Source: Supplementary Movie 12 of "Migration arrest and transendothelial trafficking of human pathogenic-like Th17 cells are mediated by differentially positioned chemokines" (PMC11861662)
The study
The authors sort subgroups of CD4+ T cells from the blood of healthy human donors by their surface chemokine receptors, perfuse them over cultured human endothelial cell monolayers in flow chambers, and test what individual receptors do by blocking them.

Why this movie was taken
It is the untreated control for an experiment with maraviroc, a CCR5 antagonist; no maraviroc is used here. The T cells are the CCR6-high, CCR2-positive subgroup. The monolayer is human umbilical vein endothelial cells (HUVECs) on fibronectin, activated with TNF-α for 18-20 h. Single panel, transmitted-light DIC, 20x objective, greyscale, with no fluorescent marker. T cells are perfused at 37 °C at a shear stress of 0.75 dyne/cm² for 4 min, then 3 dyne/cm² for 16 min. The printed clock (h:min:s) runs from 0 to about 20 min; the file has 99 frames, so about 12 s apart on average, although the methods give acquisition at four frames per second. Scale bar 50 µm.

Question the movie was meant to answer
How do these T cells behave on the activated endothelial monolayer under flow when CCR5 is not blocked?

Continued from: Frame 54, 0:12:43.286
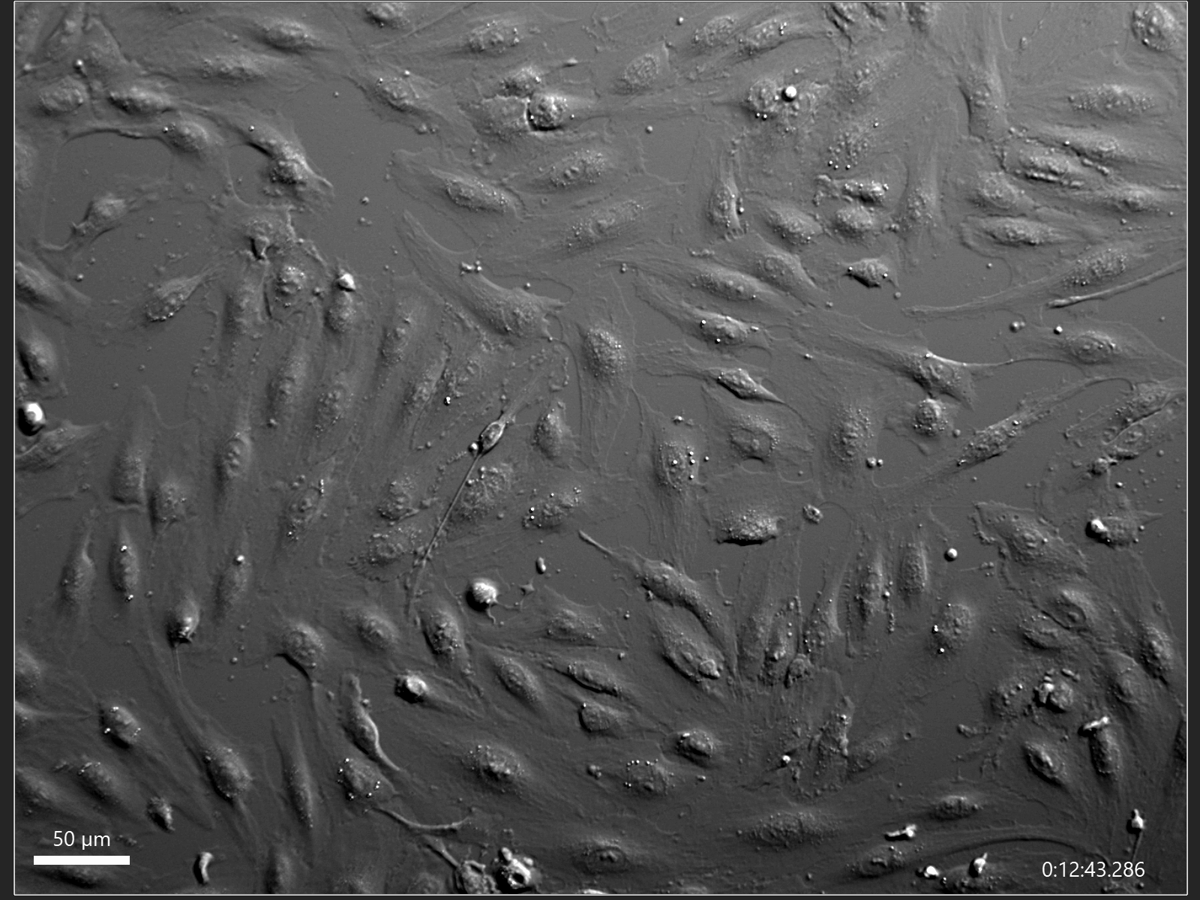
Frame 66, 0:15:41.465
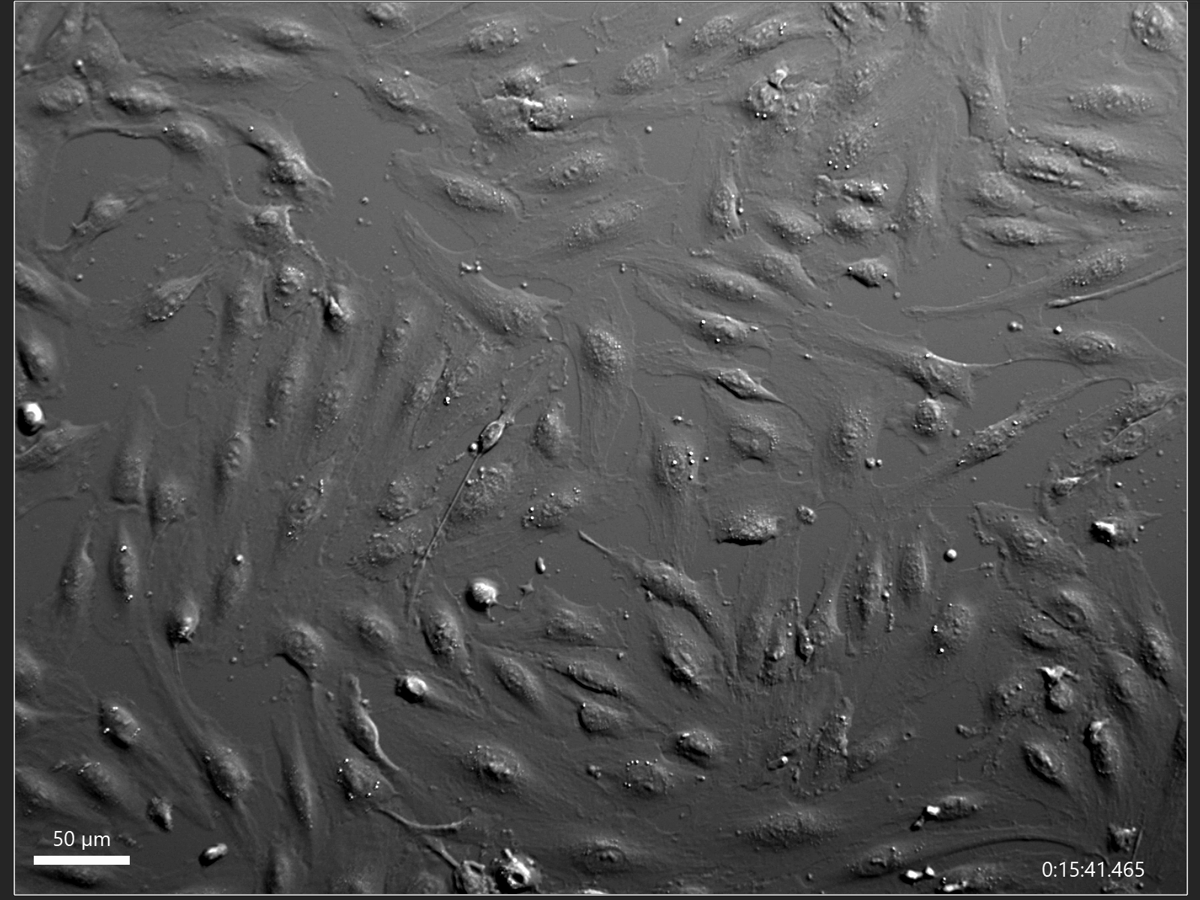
With CCR5 unblocked, low-relief migration continues in several T cells while late starters polarise, and no established T cell is clearly lost to the higher shear. The right-hand cell that dimmed earlier travels about 20 µm along the endothelial margin (roughly 7 µm/min), leaving a faint wake and not regaining its former brightness. The lower-central body covers about 15 µm and reaches an endothelial nuclear region whose granules stay visible across it, and the darkened upper-left cell works its way around another nucleus. Such sustained movement favours crawling beneath the endothelium over a brief surface flattening, although spreading on exposed fibronectin is still possible.

The upper round cell finally changes between about 13:13 and 13:42, losing its bright spherical form and later appearing lobed, so its long pause was a delay rather than permanent inability to polarise. The formerly round cell in the lower-right cluster becomes brighter and branched, which points to active probing on the surface, not crossing. Its neighbour spreads against an endothelial nucleus and loses some relief, so early crossing is possible there. The other cell of the upper-left pair moves onto a nuclear region and narrows while keeping much of its contrast.

Others stay bright: the compact right-hand cell hardly advances, while one near the lower edge elongates against an endothelial nucleus.

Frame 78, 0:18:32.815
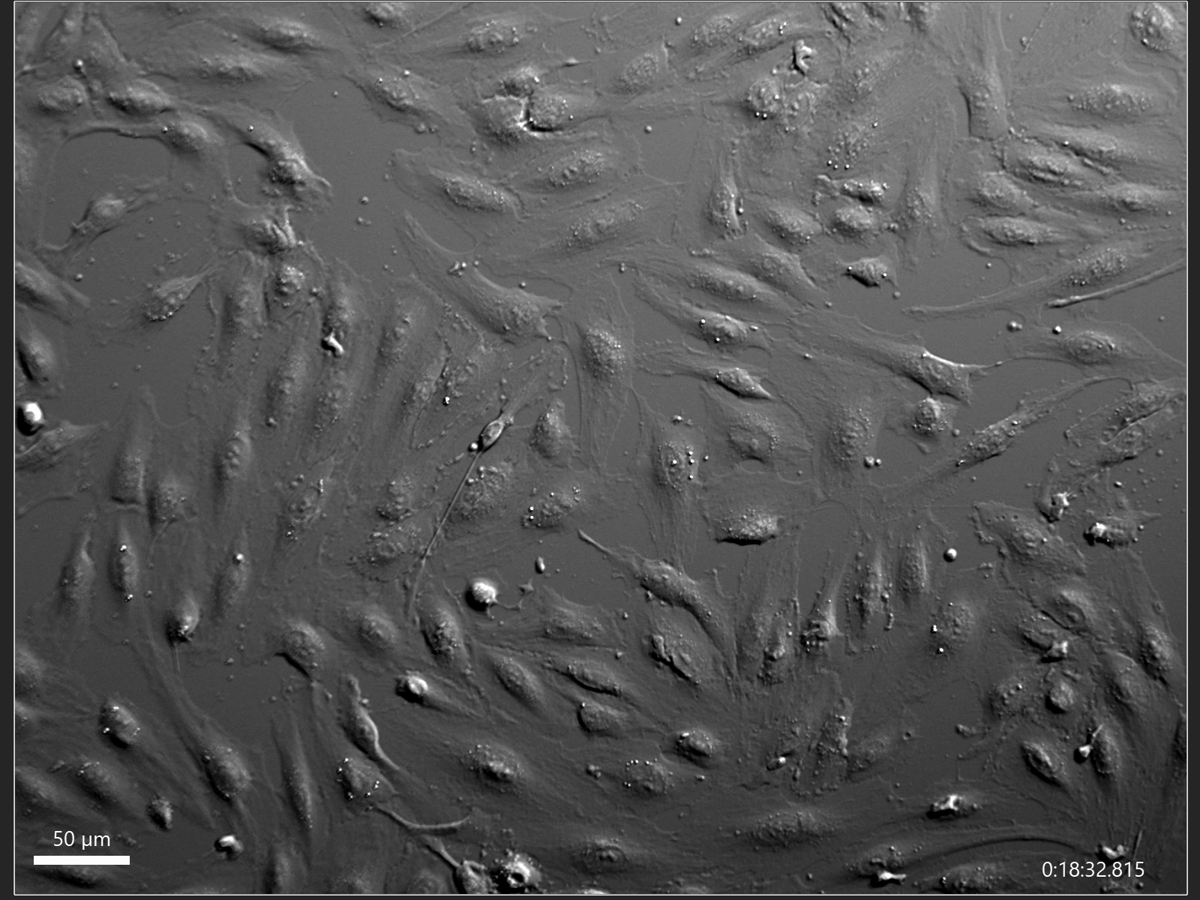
The T cells are now split between cells still probing on the surface and cells that have stayed low in relief for minutes. In the lower-central endothelium, one darkened body moves about 8 µm beneath or across an endothelial nuclear region, raising a bright ridge, and its neighbour slides along the edge of another nucleus. The darkened upper-left cell rounds its nucleus and wrinkles the nearby endothelial edge. These remain the best candidates for cells beneath the endothelium.

Dimming is not always final. The right-hand cell reaches the curved endothelial margin and between about 16:10 and 17:07 turns into a narrow, bright ridge with fine wrinkles beside it. It may be pressing on the margin from below, emerging at it, or withdrawing from an attempt; T cells do sometimes retract from under endothelium (PMC5810271). The other upper-left cell moves about 19 µm across and off its endothelial nuclear region, passing through a grey, ring-like form before it looks elongated and brighter again.

Beside an upper nucleus, a lobed T cell, probably the formerly round one, advances about 16 µm (6 µm/min), so it now migrates. The branched lower-right cell moves about 11 µm clear of an endothelial nucleus, and a lower-edge cell elongates, then contracts onto one. The irregular fragment lodged since about 6 min is swept away, while no established T cell clearly detaches.

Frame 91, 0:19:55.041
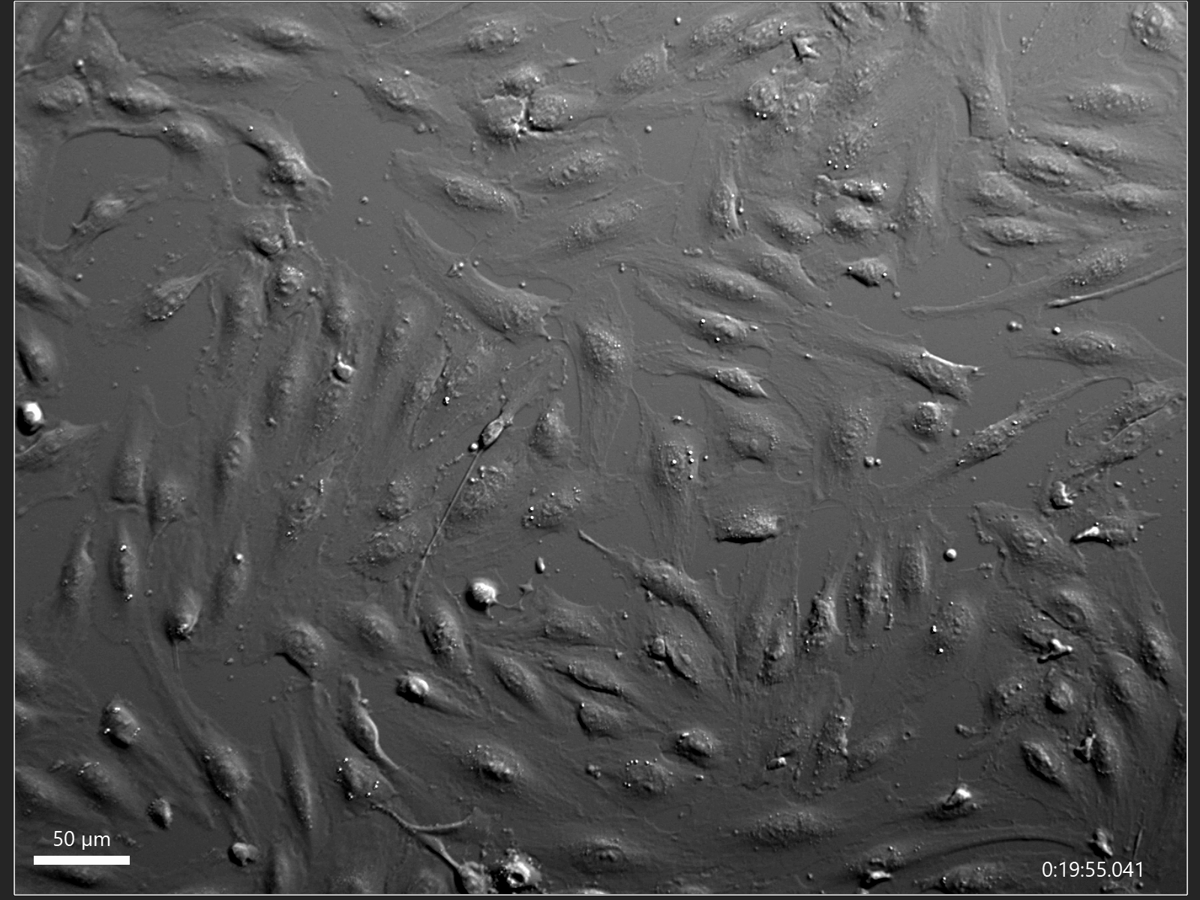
Near the end of the run the captured T cells are still probing and crawling, so with CCR5 unblocked firm arrest leads to sustained motility under 3 dyne/cm² with no obvious loss of cells. One upper-left cell moves about 12 µm (9 µm/min) away from the nuclear region it crossed, toward the next one, and becomes a rounder, lower-contrast body. The cell beside the upper nucleus turns angular and stays put. At the right, one stretches a tapered process while its neighbour, the cell that had been a ridge at the endothelial margin, becomes compact and regains its shadow. A lower-right cell extends branches, probably actin-driven sampling of the surface for a route.

Another lower-right cell dims between about 19:15 and 19:52 but leaves a body behind: flattening or early crossing, and earlier reversals forbid choosing. The lower-central candidate advances about 7 µm along its endothelial cell and narrows, still without becoming a bright, separate cell, which again fits a T cell beneath the endothelium.

Over the final 3 s, none of these cells slides or detaches, so their displacement is slow crawling, not rolling. CCR5's role requires the maraviroc comparison.

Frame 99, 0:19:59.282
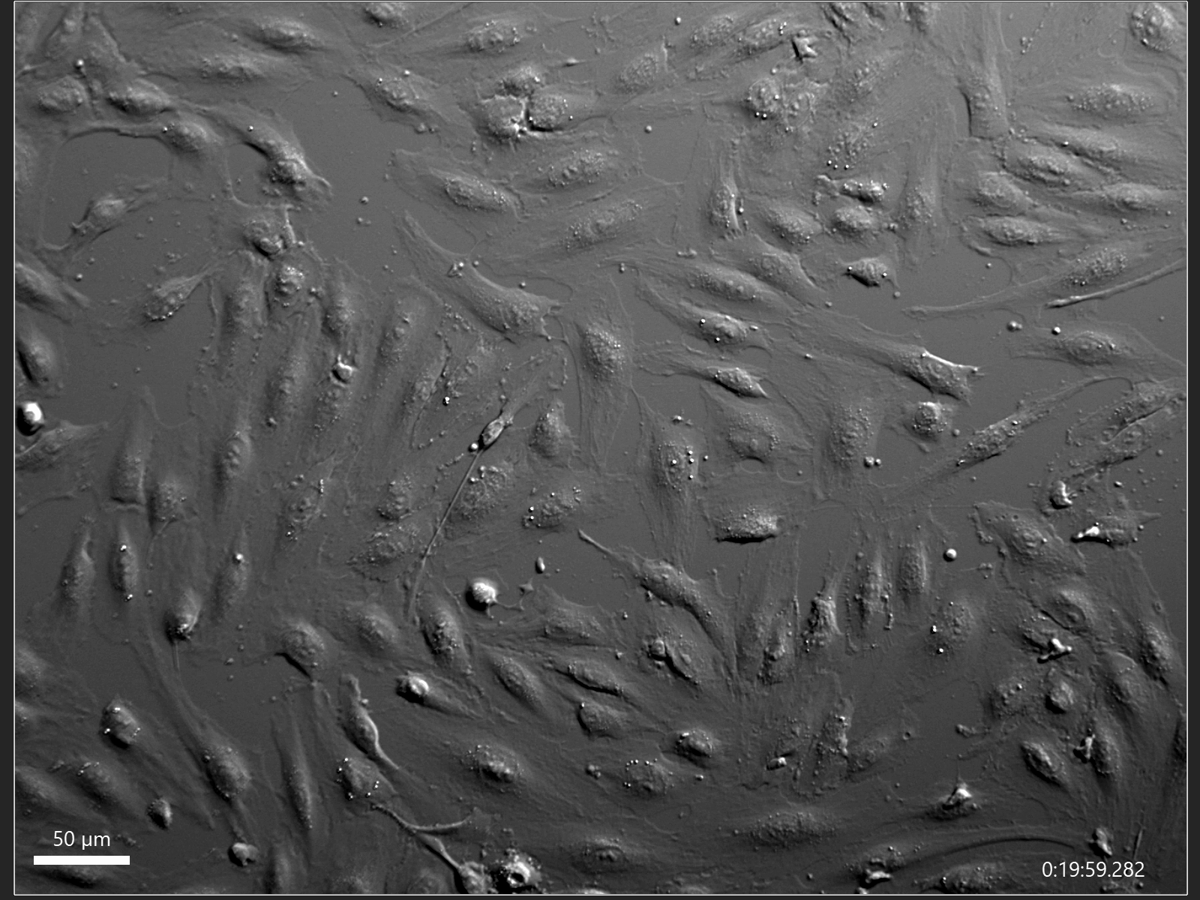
The T cells remain firmly held under the higher shear, and neither they nor the endothelium visibly changes over these last 4 s. At the 6-11 µm/min measured earlier, a crawling T cell would cover only about 0.4-0.8 µm in this time, so the stillness does not mean that migration has stopped. It does argue against rolling, which in other work typically carries cells several micrometres or more per second. The branched cell in the lower-right cluster and the tapered one at the right keep their processes, so their shape changes also need longer than a few seconds to show. No new T cell arrests.

The untreated run therefore ends with T cells that were captured mostly at low shear, resisted the step and then crawled and probed. Some probably crossed, but reversible dimming leaves the number uncertain, and what CCR5 contributes cannot be read from this movie alone.

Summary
In this model of an inflamed venule, TNF-α-activated endothelium captures flowing T cells. From other work, selectins and VCAM-1 slow them, and chemokine-activated integrins hold them. The HUVEC layer began essentially free of recognisable T cells (0:00). By 2:35 about a dozen were attached at low shear, some polarising within about 30 s, though many contacts failed. At the shear step (4:00-4:30), weakly held cells vanished and new captures almost ceased, while all fourteen settled cells held. These then crawled at roughly 6-11 µm/min, repeatedly extending, bending and contracting, probably through actomyosin and integrin turnover. By about 5:00 one lower-central cell had darkened yet kept moving as a low-relief body, and four more darkened or flattened between 7:30 and 12:15, roughly 3 to 11 min after each arrested. Most of these stayed low in relief and travelled along or across endothelial nuclear regions; one at the right regained relief after 16:10. At 19:59 T cells were still attached, some bright and on the surface, others low-relief. The HUVECs kept their overall arrangement, without widespread retraction.

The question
Largely answered for this one field. With CCR5 unblocked, these T cells are captured mostly at low shear, those that arrest firmly withstand 3 dyne/cm² (4:00 against 4:30), and they crawl and probe until the end (5:43-19:59). Those behaviours are clear. Transmigration is likely for several: the lower-central body moved about 50 µm at roughly 5 µm/min after darkening (5:00-15:41). In a similar assay stepwise darkening was scored as crossing and confocal imaging confirmed T cells under the monolayer (PMC5869018), and T cells under endothelium are flatter and slower (PMC5810271). The exact number is unclear, because some dimming reversed (5:43-7:11, 16:10-19:55) and gaps in the monolayer add doubt. In MAIT cells, blocking CCR5 left the numbers arresting and crossing unchanged but lengthened the time from crawling to crossing (PMC5869018). Whether that holds here needs the maraviroc movie and repeats.

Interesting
First, two cells resisted the shear step while round and polarised only much later: one in the lower-right cluster after about 11:44, one near an upper nucleus at about 13:13-13:42. Both then crawled. Arrest and polarisation may have separate thresholds, perhaps set by local chemokine. The delay is clear, the cause a guess. Imaging integrin activation and calcium while blocking individual receptors would test it.

Second, dimming followed by renewed relief may be aborted diapedesis, or re-emergence from below. The right-hand cell did so at an endothelial margin, after about 5 min of low-relief travel. The reversal is fairly certain, its meaning is not. Confocal imaging of labelled T cells and endothelial junctions would show depth and route.

Third, bright T cells lie mostly beside endothelial nuclear regions and toward the right and lower parts of the field, with few on the left (4:30, 9:35). This could reflect patchy adhesion molecules or chemokines, or uneven flow and chance. Confidence is low with so few cells. Staining VCAM-1, ICAM-1 and bound chemokine afterwards, across many fields and with flow reversed, would separate these.

